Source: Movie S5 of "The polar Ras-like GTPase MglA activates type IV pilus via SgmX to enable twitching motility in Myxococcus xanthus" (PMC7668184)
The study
The authors fluorescently label the major pilin, PilA, in living cells of the rod-shaped soil bacterium M. xanthus, and compare strains to ask how the Ras-like protein MglA influences the type IV pili used for twitching motility.

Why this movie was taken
It shows a strain carrying MglA Q82A, a variant that cannot hydrolyse GTP. The cells also make PilA D71C, a pilin with an added cysteine, alongside normal PilA. A cysteine-reactive Alexa Fluor 488 dye added from outside labels this pilin, so brightness reports labelled pilin, whether in the cell envelope or in filaments. Cells lie on carboxymethylcellulose-coated glass in a flow chamber and are imaged by TIRF microscopy, which detects fluorescence close to the glass. Single greyscale panel with several cells; one frame every 2 s for about 2 min, with the clock in seconds printed at lower right. Scale bar 4 µm. The large bright round object is not identified in the paper.

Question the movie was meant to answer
Where is labelled pilin found in these cells, are filaments visible and where, and how do they and the cells behave over time?

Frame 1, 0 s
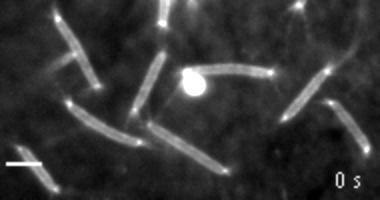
Each *M. xanthus* rod carries a reserve of pilin, PilA, in its inner membrane, and envelope-spanning machines at the pole draw on it to build type IV pili. From other work, the motor ATPase PilB drives extension and PilT drives retraction, and a retracting pilus stuck to a surface pulls the cell forward. Wild-type cells normally assemble pili at one pole, the leading one, where MglA-GTP accumulates; its GAP, MglB, keeps it off the lagging pole. MglA Q82A stays GTP-bound, so this strain tests whether losing that polarity switch changes where pili form.

Labelled PilA already lines the envelope of every rod, with the edges brighter than the middle in several, and most cells also have a bright spot at both poles. Faint filaments leave some poles: a long, curved one extends from the upper pole of a rod on the right, and thin strands trail from the cell at the top right edge. Shorter wisps at other poles, some at both ends of one cell, suggest bipolar piliation, although a polar spot alone could be concentrated pilin or short, unresolved pili. The side-on rod that dims away from its bright pole is probably tilted off the glass. One frame cannot show whether these filaments extend, retract or pull.

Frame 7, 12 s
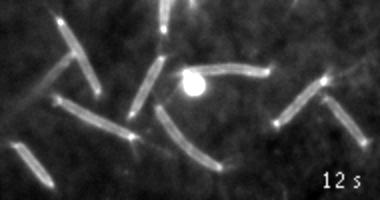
The bipolar piliation suspected earlier now looks real: the left-centre rod carries filaments at both poles and moves both ways along its axis. It first advances about 1 µm, clearly bowed, until its front pole meets the rod to its right, while thin strands run from its rear pole toward the dim rod. Between 8 and 10 s it largely straightens and springs back toward that rear pole by over 1 µm, ending more than 1.5 µm behind its furthest advance. Thin pili splay from the pole it is retreating from. Opposing pili probably compete, with the front attachment giving way so that stored bend and rear pili carry the cell back, although contact may help.

As they separate, the neighbour's near pole jumps toward the bright object while its far pole moves little, so that rod bows in turn. A straight filament spans that gap and looks shorter afterwards, as expected if it retracts under load, though which cell owns it is unclear.

The right-hand rod's long filament straightens and becomes patchy as the cell slips away from it. The dim side-on rod now shows more of its length, which supports tilt.

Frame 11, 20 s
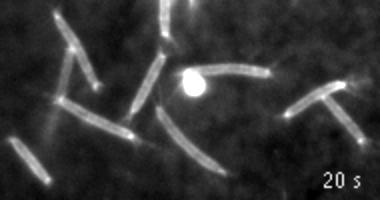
The right-hand rod reverses direction and moves back toward the pole it had been slipping away from, as expected if pili there attach and retract. It first pivots between 12 and 14 s, then glides along its axis by about a fifth of its length. A fan of thin pili spreads ahead of its front pole, clearest at 16-18 s and shorter by 20 s, although filaments can also leave the TIRF layer. A wisp at the rear pole shows that this cell, too, is piliated at both ends.

Its flank meets the neighbour's pole, and its front end bends past that contact, so the neighbour may act as a pivot while the pili pull.

The bowed central rod partly straightens as its far pole advances toward its own wisps, while filaments remain at the other pole; opposing tension is plausible. The tilted rod swings around its bright, glass-side pole toward the left-centre rod. Its dim end is probably free, so flow or thermal motion could explain this as well as pilus pulling.

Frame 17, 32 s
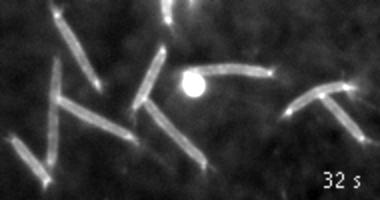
The tilted rod now makes a rapid run toward its formerly dim pole. Its outline sharpens and a bright polar spot appears there between 26 and 28 s, confirming that this end had been off the glass. By 32 s the cell has slid about a fifth of its length that way, reaching the lower-left rod's pole, while its other pole leaves the upper-left rod and dims. Landing may have let pili on the lowered pole attach and pull, but no filament is resolved ahead of it, so passive settling or flow cannot be excluded.

The bowed central rod reverses, mostly between 22 and 26 s, and straightens as its front pole meets the neighbour's flank. The cell above that neighbour backs off by almost 2 µm, its pole still in view. A broad sheaf of pili trails from that pole at 22-28 s and has largely gone by 30 s, so these filaments did not hold it in place.

The right-hand rod barely advances but bows further over the neighbour's pole, with filaments at both ends, consistent with opposing pulls across a pivot. Elsewhere, polar wisps change shape within seconds while their cells hardly move, so visible pili alone do not guarantee net movement.

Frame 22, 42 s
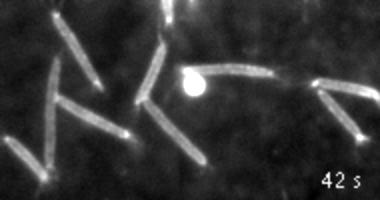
The right-hand rod breaks its stalemate. It stays bowed over its neighbour's pole through 34 s, then by 36 s it is straight, its rear pole having swung sideways by about a third of a cell length. It next glides toward its bright front pole, covering about another quarter of its length and leaving view at the front by 42 s. This sequence supports the opposing-pull idea: pili at the rear probably let go, releasing elastic bend and letting front pili win. Wisps still trail from the rear pole at 38 s, so piliation need not have been lost there. The growing bright front region could be pilin returned by retraction or closer contact with the glass.

The neighbour barely shifts, so it served as an obstacle rather than being towed along. Most other rods move only slightly while their polar pili keep changing. The short central rod creeps toward its upper pole as a filament appears ahead of it at 40-42 s, which is suggestive but too small to establish pulling.

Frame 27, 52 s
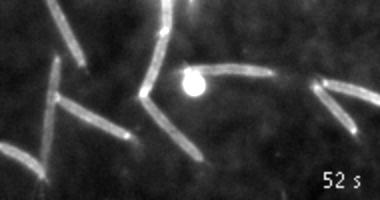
The short central rod keeps the course of its earlier creep, and it and the cell above close the gap between them, each advancing about a sixth of the short rod's length, mostly between 44 and 50 s, until their poles touch. Wisps occupy that gap beforehand, so pili from one or both cells probably attached to the other and retracted, although pulling on the glass would look similar.

The upper-left rod glides toward its upper pole by about a third of its length, while thin pili trail from its rear. As before, rear filaments do not prevent movement if they are unattached or weakly loaded.

The right-hand rod's neighbour, until now a passive obstacle, slides about 1.3 µm, a fifth of its length, toward its upper pole and pushes past the right-hand rod's rear pole. A faint filament bridges that pair and the horizontal rod at 44-46 s, so it may have pulled the neighbour. It is unresolved by 48 s while the slide continues, and the horizontal rod stays put, so other pili or gliding could also drive it. The right-hand rod slips slightly farther away and then stalls.

The lower-left rod bows abruptly by 44 s and stays bent, its lower pole nearly fixed, perhaps anchored by pili there.

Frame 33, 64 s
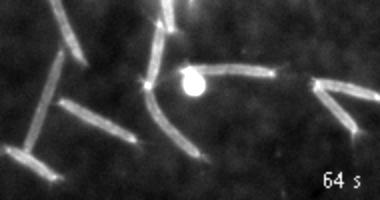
The lower-left rod releases its bend and then glides. It is nearly straight by 56-58 s and advances steadily toward its lower pole, about a quarter of its length by 64 s, with thin pili ahead of that pole. Its rear pole, now in view, also bears wisps, so this is another bipolarly piliated cell. Front pili probably pull it past the dim rod, whose lower pole ends up against its flank as that rod swings and shifts back to the upper-left rod; contact or linking pili may contribute.

The right-hand rod reverses: its rear pole moves back against its neighbour's and its former front pole re-enters view. The neighbour extends a long filament from its lower pole around 58-60 s, reduced to short wisps by 64 s with little displacement, as expected for unloaded retraction, or loss from the TIRF layer.

The short central rod slides alongside the cell above, while the pole of the rod below follows and that rod bows, suggesting adhesion or pilus coupling between their poles.

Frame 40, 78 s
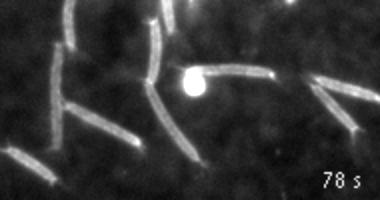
The dim rod's lower pole works loose from the lower-left rod and the cell swings in until it rests against the left-centre rod's pole. Its lower end rocks back and forth from 70 s, then moves more than 1.5 µm between 76 and 78 s, while its upper end beside the upper-left rod hardly shifts, so the cell turns about that end. Thin strands from the left-centre pole span the gap through much of the interval, resolved as two short filaments at 74-76 s, so pili may have caught the dim rod's flank and retracted. However, the rocking and the large excursion of the free end fit a tethered rod moved by flow or thermal motion just as well, with the left-centre pole as a stop. The left-centre rod itself backs away by nearly 1 µm, so it did not travel to meet its neighbour.

The upper-left rod slides farther upward, mostly by 68 s, with a long filament trailing from its rear that is reduced to wisps by 72 s, through retraction, breakage or loss from the TIRF layer.

The lower-left rod stalls although both poles keep wisps. The lower central rod partly straightens, still joined to the short rod at the pole, while the right-hand pair barely moves.

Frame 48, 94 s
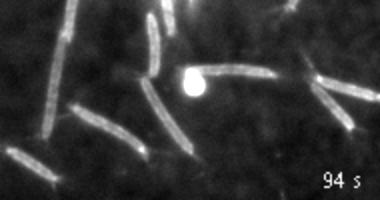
The dim rod swings away from the left-centre rod, so the contact seen at 78 s did not last. Its lower pole is off by 80 s, returns for a second brief touch at 84 s, its lower end then looking blurred, and is away again by 86 s. This repeated swinging about its upper end suggests a loosely held rod moved partly by flow or thermal motion, rather than one steadily pulled. It also slides upward by about a tenth of its length, along the upper-left rod. The left-centre rod backs slightly toward its bright lower pole, which carries wisps and curves. From 88 s filaments again span the gap, one distinct at 94 s without closing it: a pilus can link cells before, or without, effective pulling.

The lower central rod advances toward the short rod by about a tenth of its length while pili fan out beside their joint. It straightens, and the poles slip apart by 92-94 s, suggesting that their link loosened.

The right-hand pair's joined poles send out straight filaments from 86 s, two by 90-92 s, one of them more than 4 µm long. By 94 s only a shorter one remains. The cells hardly move, so these pili probably extended without a productive attachment. The top-edge cell's pole re-enters with filaments ahead.

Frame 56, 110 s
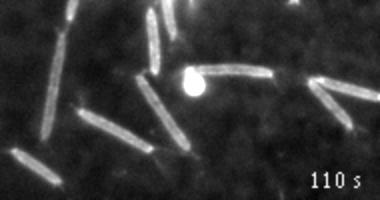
The upper-left rod pulls clear of the dim rod, sliding upward by about a quarter of the dim rod's length, mostly after 96 s. Their overlap becomes a gap crossed by thin filaments at 108-110 s, yet the dim rod barely moves. These pili are probably slack, unattached at one end or paying out, so they do not tow it.

The left-centre rod's filament to the dim rod fades at 96 s and is barely resolved by 100 s, as the cell advances slightly toward its lower pole. Pili there reach the lower central rod's pole, clearly from 96 s. The left-centre rod then straightens as that pole swings toward its neighbour, while the neighbour shifts slightly closer, consistent with mutual pulling. Fresh wisps still appear at its rear.

The lower central rod's upper pole keeps a fine strand to the short rod by 104-110 s, so their separation probably did not end pilus contact. A long filament seen from it at 104 s is gone by 106 s. The right-hand pair's straight filament is a stub at 96 s and gone by 98 s without displacement, fitting unloaded retraction or loss from the TIRF layer.

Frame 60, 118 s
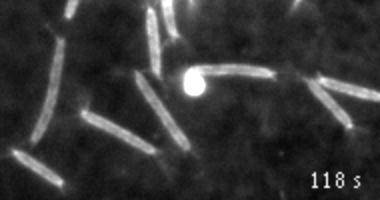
The dim rod is now drawn toward the pole of the lower-left rod, probably by pili linking the two. Faint strands show in their gap at 112 s and again by 118 s. Its lower pole swings that way by about a tenth of its length, fastest after 114 s, and the body bows. Its upper pole slides down too, widening the gap to the nearly stationary upper-left rod, so that cell's pili do not hold it. The lower-left rod barely moves, leaving the strands' owner uncertain; pulling on the glass or flow could contribute.

The left-centre rod advances slightly toward its lower pole. Its link to the lower central rod is lost from view by 114 s, but another filament still points ahead, while a dense tuft persists at its rear: bipolar piliation with small net movement.

Filaments span the gap between the horizontal rod and the right-hand pair from 114 s without closing it, and pili splay from the cell above the short rod by 118 s. Polar pili thus remain dynamic to the end.

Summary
*M. xanthus* builds type IV pili at its poles from pilin stored in the envelope. From other work, PilB extends pili and PilT retracts them, and a retracting pilus that is attached pulls the cell. MglA Q82A should stay GTP-bound, weakening the polarity control that normally restricts pili to one pole.

Here several rods carry filaments at both poles and move in short runs, stalls and reversals. The left-centre rod advances while bowed, then straightens and springs back at 8-10 s. The right-hand rod reverses by 20 s, bows over its neighbour, and straightens suddenly at 34-36 s before gliding off. At 42-52 s its neighbour slides past it, and the short central rod meets the cell above. The lower-left rod bends by 44 s, then straightens and glides by 64 s. The dim rod swings against the left-centre rod at 78 s and again at 84 s, then away. At 112-118 s it swings toward the lower-left rod. Opposing pili probably explain much of this, although contact, flow and tilt also contribute.

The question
Largely answered for location and dynamics. Labelled PilA lines the whole envelope, often concentrates at both poles (0 s), and forms thin filaments; those whose origin can be traced leave poles. Filaments at both ends of one cell are clearest on the left-centre rod (12, 118 s) and right-hand rod (32 s). They appear, splay, bridge cells and vanish within seconds, for example straight filaments that grow from 86 s and are gone by 98 s. Cells bend, reverse, stall or glide, with modest net movement overall.

In the same study's wild-type movies, a cell shows filaments mainly at one pole at a time, and they switch poles at a reversal. No filaments are evident in its ΔpilB movie or in MglA Q82A cells lacking SgmX. Electron microscopy elsewhere found pili at both poles in about a third of MglA Q82A cells and in no wild-type cells; mutants with many bipolarly piliated cells reversed often with little net movement (PMC7519303). Together these support loss of one-pole control.

This movie does not show which filament causes which movement, or separate retraction from breakage or loss from the TIRF layer. Gliding motors may also act: MglA Q82A makes gliding cells reverse often too (PMC7519303).

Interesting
1. Rods store elastic bend and release it abruptly (left-centre rod, 8-10 s; right-hand rod, 34-36 s; lower-left rod, 44-58 s). This could be a tug-of-war ending when one pole lets go. Moderately sure. Test: compare bending in MglA Q82A cells lacking PilT, which should retract poorly, in cells lacking gliding motors, and in unipolar wild type, with pili imaged faster.

2. Filaments bridge neighbouring cells, sometimes before one moves (44-46 s, 74-78 s), sometimes without closing the gap (88-94 s, 114-118 s). Cells may pull on each other, but only productive attachments transmit force. Fairly sure of the bridges, much less sure of pulling, since the dim rod also rocks freely. Test: label strains with different dyes to identify owners, mix piliated with ΔpilA cells, and stop flow.

3. The horizontal rod stays almost fixed beside the bright object throughout, although wisps appear at its free pole and, briefly, at the pole beside the object (16, 48, 60 s). Attachment to the object may outweigh pilus pulling, opposing pili may cancel, or its pili may not grip. Tentative, since the object is unidentified. Test: displace the cell with an optical trap, or compare cells with and without such objects.

